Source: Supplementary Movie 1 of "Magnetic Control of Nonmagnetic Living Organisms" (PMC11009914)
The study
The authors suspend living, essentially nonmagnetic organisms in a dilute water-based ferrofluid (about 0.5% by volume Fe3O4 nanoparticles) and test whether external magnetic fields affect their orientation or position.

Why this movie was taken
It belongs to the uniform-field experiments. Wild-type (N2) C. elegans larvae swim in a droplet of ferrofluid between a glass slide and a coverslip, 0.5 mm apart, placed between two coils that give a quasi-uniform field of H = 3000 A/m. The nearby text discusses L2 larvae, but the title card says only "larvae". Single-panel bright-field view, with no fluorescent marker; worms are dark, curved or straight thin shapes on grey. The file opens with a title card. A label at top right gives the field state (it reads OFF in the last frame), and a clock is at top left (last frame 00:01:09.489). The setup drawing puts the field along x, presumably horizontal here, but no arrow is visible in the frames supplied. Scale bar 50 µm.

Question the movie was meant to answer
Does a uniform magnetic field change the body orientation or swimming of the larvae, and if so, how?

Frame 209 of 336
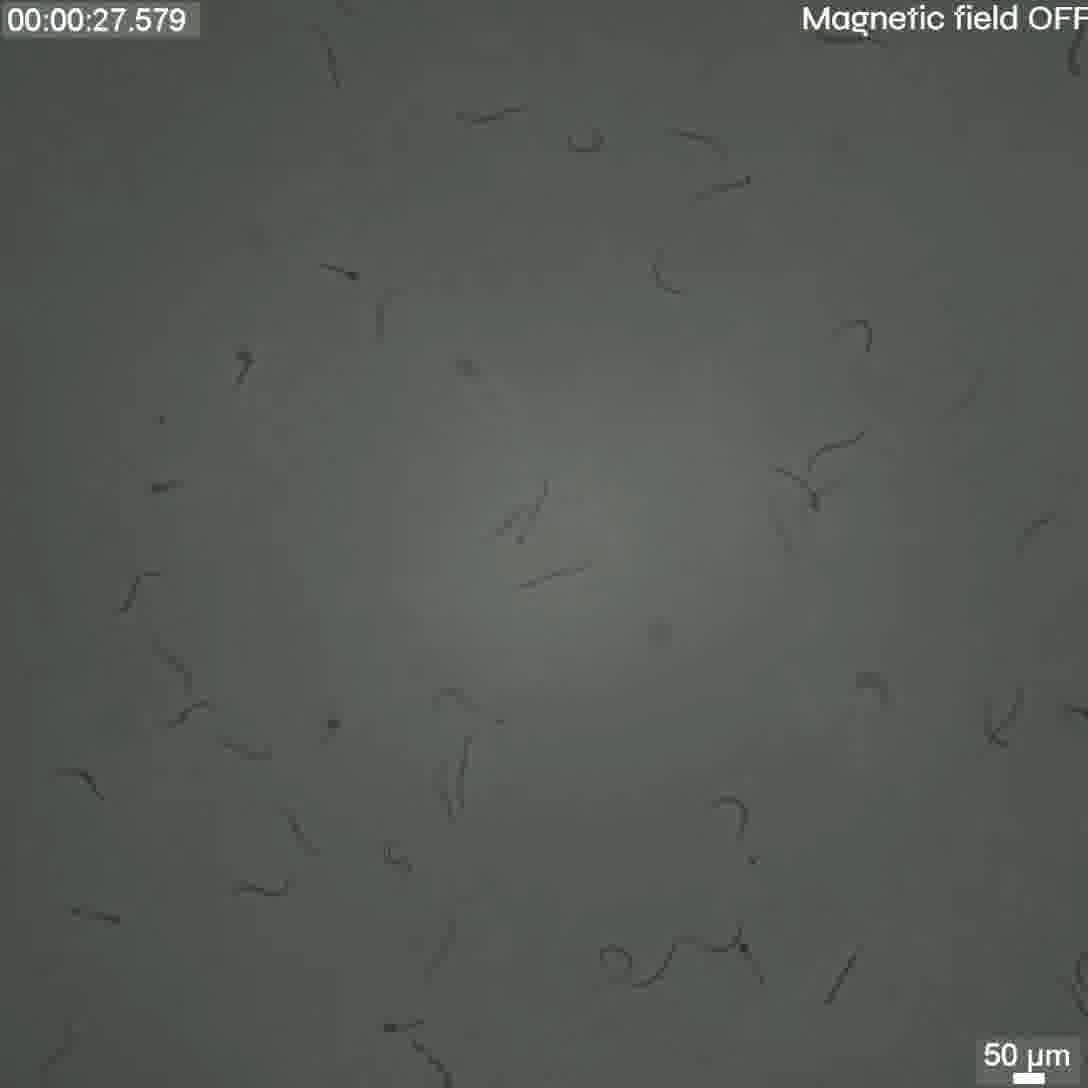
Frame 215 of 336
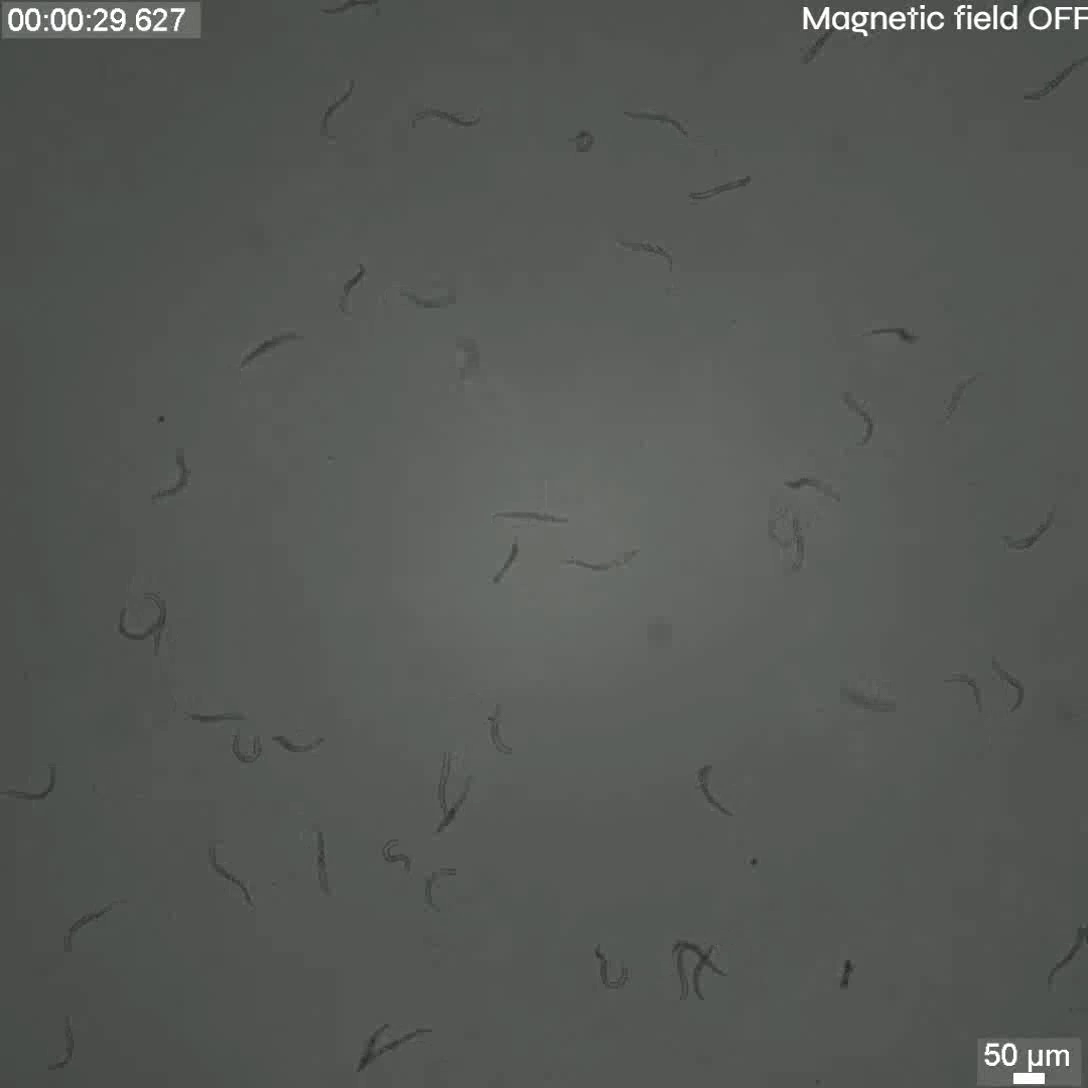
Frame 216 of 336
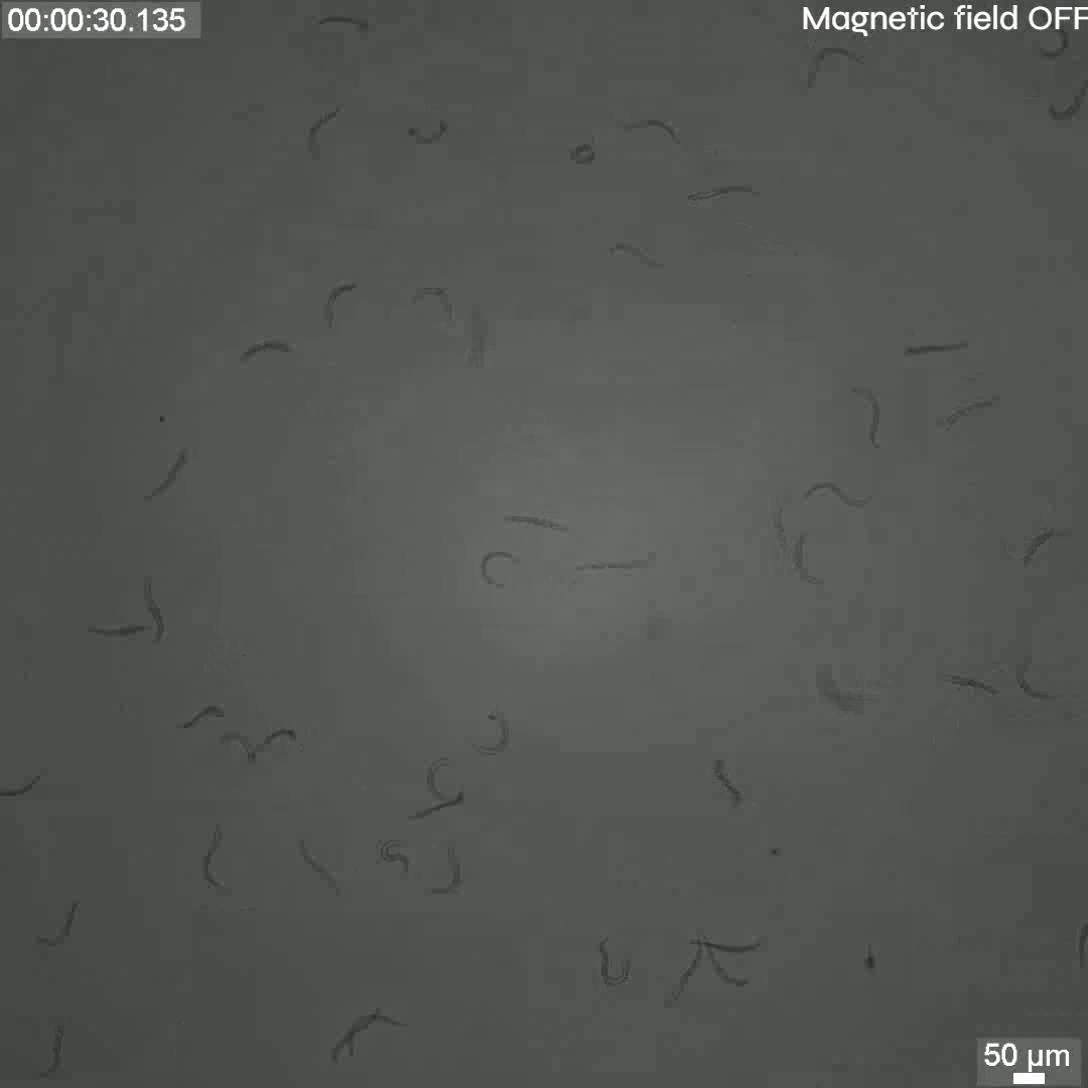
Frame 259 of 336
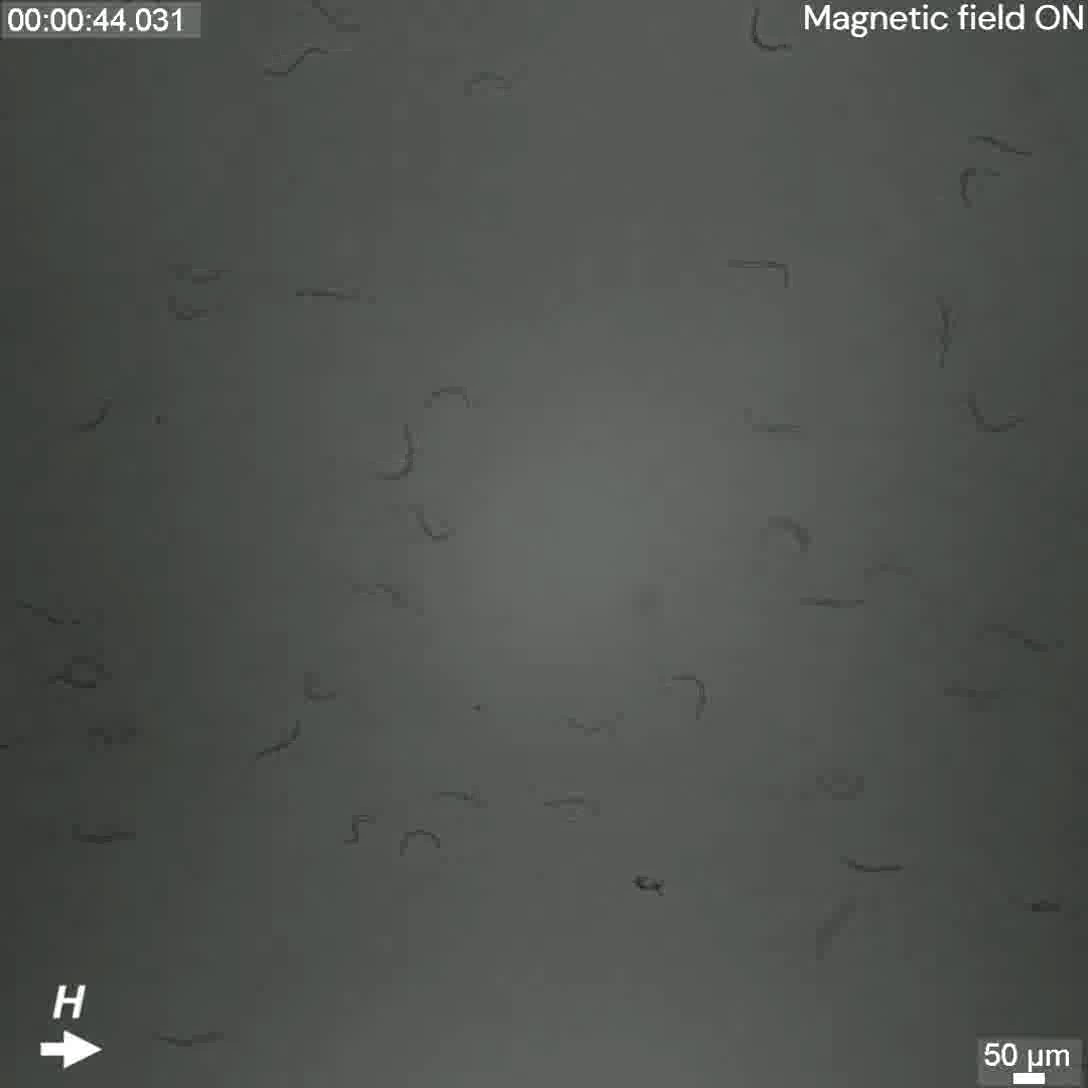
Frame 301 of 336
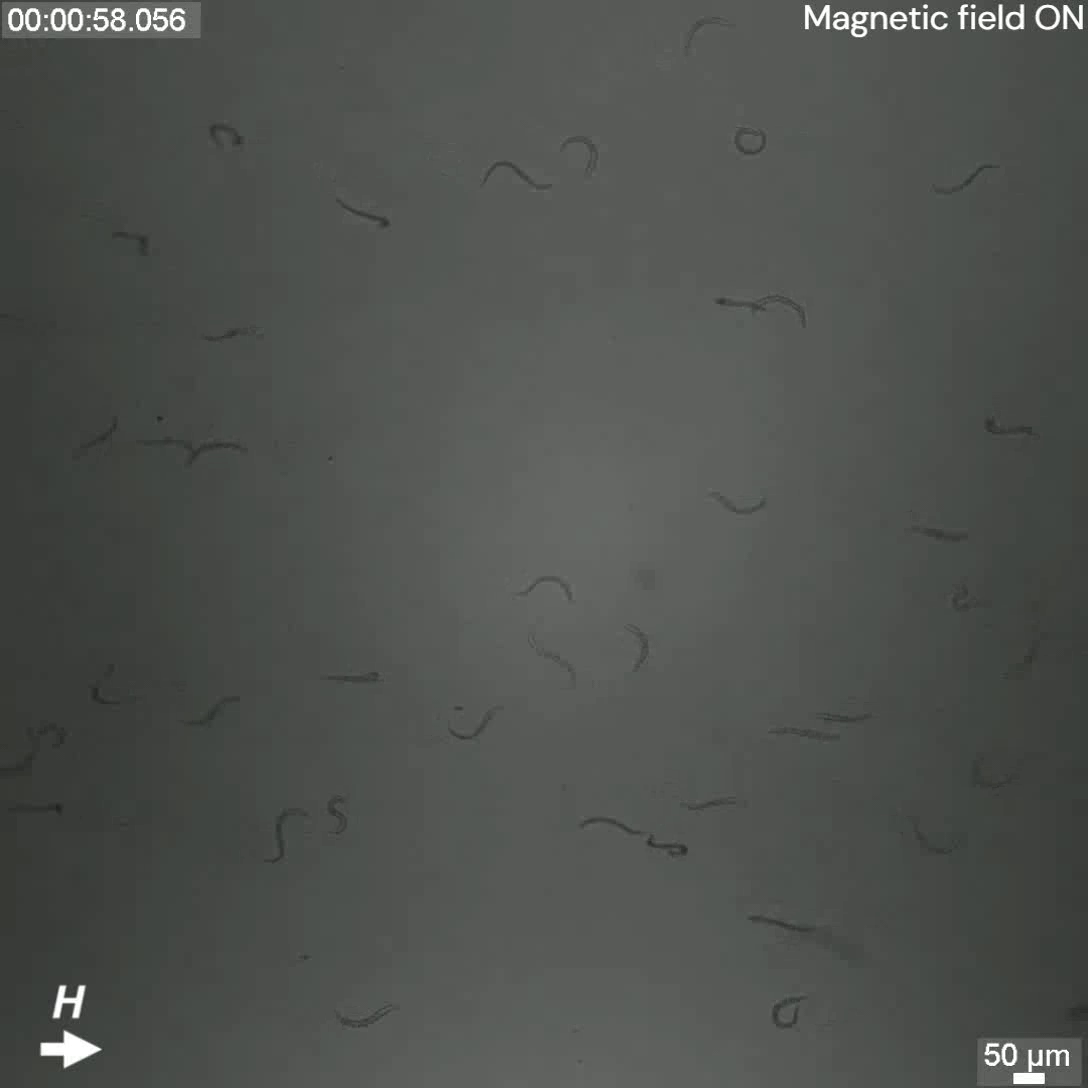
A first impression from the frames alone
The 'stuck' misaligned larva actually drifts with the fluid, so attachment may not explain why it ignores the field. Seen in frames: my notes treat this larva as attached. Read across the contact sheets, it holds its place before the field (frames 209-216). It then moves about one body length outward along H and inward across H (frames 221-301), and creeps partly back after switch-off (frames 316-336). The speck at the left does stay fixed. Inference: a larva free enough to be carried should also be free to rotate, yet it stays compact and off-axis for 30 s of field. Its curled body may have too little long axis for the torque to grip. It would then be a natural test that body shape, not only muscle activity, sets magnetic alignment. One-point adhesion that creeps, or slow flow near a wall, remain possible.

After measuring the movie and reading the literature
One drifting larva that ignores the magnetic field
When the field is on, one bent larva that had stayed in place is carried about a body length and mostly lies across the field; neighbours caught at an equally bent moment do line up, but too few stay bent for long to rule out that its lasting curl is the reason.

This concerns one larva in one movie and one field pulse. The test that would settle it, larvae paralysed straight or curled away from walls, cannot be run here.

The first reader saw a compact S-shaped larva move during the field although it had seemed stuck, and proposed that its curled body, not attachment, might explain why it does not align.

The movement is real. For 30 s before the field the animal writhes on one spot, its lower end almost fixed. From about frame 216 it travels about 1.3 body lengths left and up, and returns about a quarter of that after switch-off. Two specks stay within about 2 px, whereas another speck and a blurred blob move with the field and nearly stop after it. Differing displacements suggest non-uniform flow rather than a shifted camera. But nearby worms moved on average the other way, and the larva outpaced the closest speck, so its own crawling may contribute.

It mostly lies across the field: order -0.41 before and -0.37 during, while the population rises from about 0.1 to 0.8. It is not frozen: in one of six episodes it lies towards the field, then leaves. Of 51 other tracks, one falls just below zero (-0.02).

Does shape explain it? Straighter worms align better: 0.25, 0.54, 0.72 and 0.84 from most bent to straightest, against 0.07-0.11 without field, and track averages agree (r=0.54). Yet worms at the same momentary shape align where this larva does not: 0.63 against -0.43, and 0.50 against -0.47 when the missed aligned spell is included. It was chosen for misalignment, so the p values flatter. Momentary curl is therefore not enough. Lasting curl is not excluded: only four other tracks are as bent on average, their order ranges from -0.02 to 0.83, and none stays bent throughout.

Resting is not enough either: other resting or slow larvae came to lie along the field.

Best reading, inferred: yielding wall contact with slow carriage by fluid (about 0.5). Lasting body shape, and a small or unwell larva, are each about 0.2. Rigid attachment is refuted; yielding attachment is not.

The paper reports alignment of an ellipsoid axis and blames failure on internal torque; nothing I read or viewed there shows a resting misfit, drift or posture breakdown. Movies S2 and S4 use gradients and cannot test it. The paralysis control exists for gravity.

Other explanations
1. Body shape alone (first reader's idea), about 0.2. FOR: alignment falls with momentary bending, 0.84 to 0.25 [12]; across ON tracks mean straightness and alignment correlate, r=0.54, against -0.02 before the field and 0.45 after it [20]; the straighter tracks (E/L>0.8, n=39) average 0.81 [39]. AGAINST: worms of matched momentary shape align [38, 39]; at E/L 0.7-0.85 the larva is -0.53 against 0.68 [14]; worms whose tangents nearly cancel (order <0.15) keep chord S=0.67 [38]. MISSING: the control for lasting bending. Only 4 other ON tracks are as bent on average as the larva (E/L<=0.73), with S -0.02, 0.32, 0.69, 0.83; the 2 most bent are the two lowest; none is bent throughout (90th-percentile E/L<=0.85: n=0) [39]. So momentary curl is rejected as the sole cause; lasting curl is not.
2. Small or unwell larva with persistent abnormal bending overpowering a reduced torque, about 0.2. FOR: contour 53 against 60 px (quartile ranges overlap) [26]; lasting S posture [7, 8]. AGAINST: the paper finds smaller larvae align best [17]; skeleton length is underestimated in tight bends.
3. Rigid pinning, <0.05: rejected by the displacement [12, 27].
4. Stage, camera or coverslip shift, about 0.05: two specks are fixed and displacements differ between objects [11, 12]. Weaker if the fixed specks are optical dust; the opposite-moving speck [1] still argues against.
5. Codec artefact, about 0: jumps at 216 and 310 [2], but drift is gradual between.
The flow's driver (coil heat, ferrofluid redistribution, field non-uniformity) cannot be separated here.

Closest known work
Nearest: PMC11009914 (opened; source paper): same larvae, same field, same alignment, with a torque for a straight prolate ellipsoid against internal torque. Left as new: the measured fall of alignment with momentary bending, the field-locked drift, and one larva that mostly does not align.
PMC8439010 (opened at passages): C. elegans aligning with gravity; paralysed worms do not, so that response is active. Same question of passive or active alignment; different force, and it has the paralysis control this movie lacks.
PMC4277086 (abstract only): short slow waves in viscous media or on agar, long fast waves in thin fluid; indirect support for wall contact.
PMC6780716, PMC8228220 (abstracts only): simulated thermal convection of ferrofluid in magnetic fields; one possible flow driver, no organisms.
Searches for bent or flexible nonmagnetic bodies in ferrofluid gave nothing closer [30, 32].

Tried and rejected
Tangent order as the true magnetic axis (a vertical S has mostly horizontal segments and could be secretly aligned): the larva's tangent order along H is -0.32 OFF, -0.03 ON, -0.06 in the second OFF, so the shift does not track the field; in strongly bent worms the chord aligns better than the tangents [14, 38].
Population drift from linked worms: swimming dominates; near the larva the mean worm motion was to the right (+6.6 px/s, SE 2.2, n=9), opposite to its drift, so it does not support a common leftward flow at all depths [15].
First automatic larva track failed at frame 233 and was redone with seeds [10, 12]. The speck track in a check was lost after about frame 298; checks give its later positions.
First matched test [38] left out frames 262-289, where the larva lay towards H; repeated with them [39].
Stationary comparators: larva at (721,191), 0.1 px/s before the field [26], had begun turning by frame 191 but then lay near-horizontal and was carried [24]; a faint one near (800,550) seems freed and lies horizontally after switch-on [25]; a bent one at (241,737) was lost in a crowd [34]. Other slow ON tracks: S 0.47-0.73, n=4 [26].
Scale bar: 30.5 px = 50 um [6] makes larvae only ~100 um long, too short for L1/L2, so body lengths are used.
Tracks are linked fragments of at least 10 detections, not individual animals.

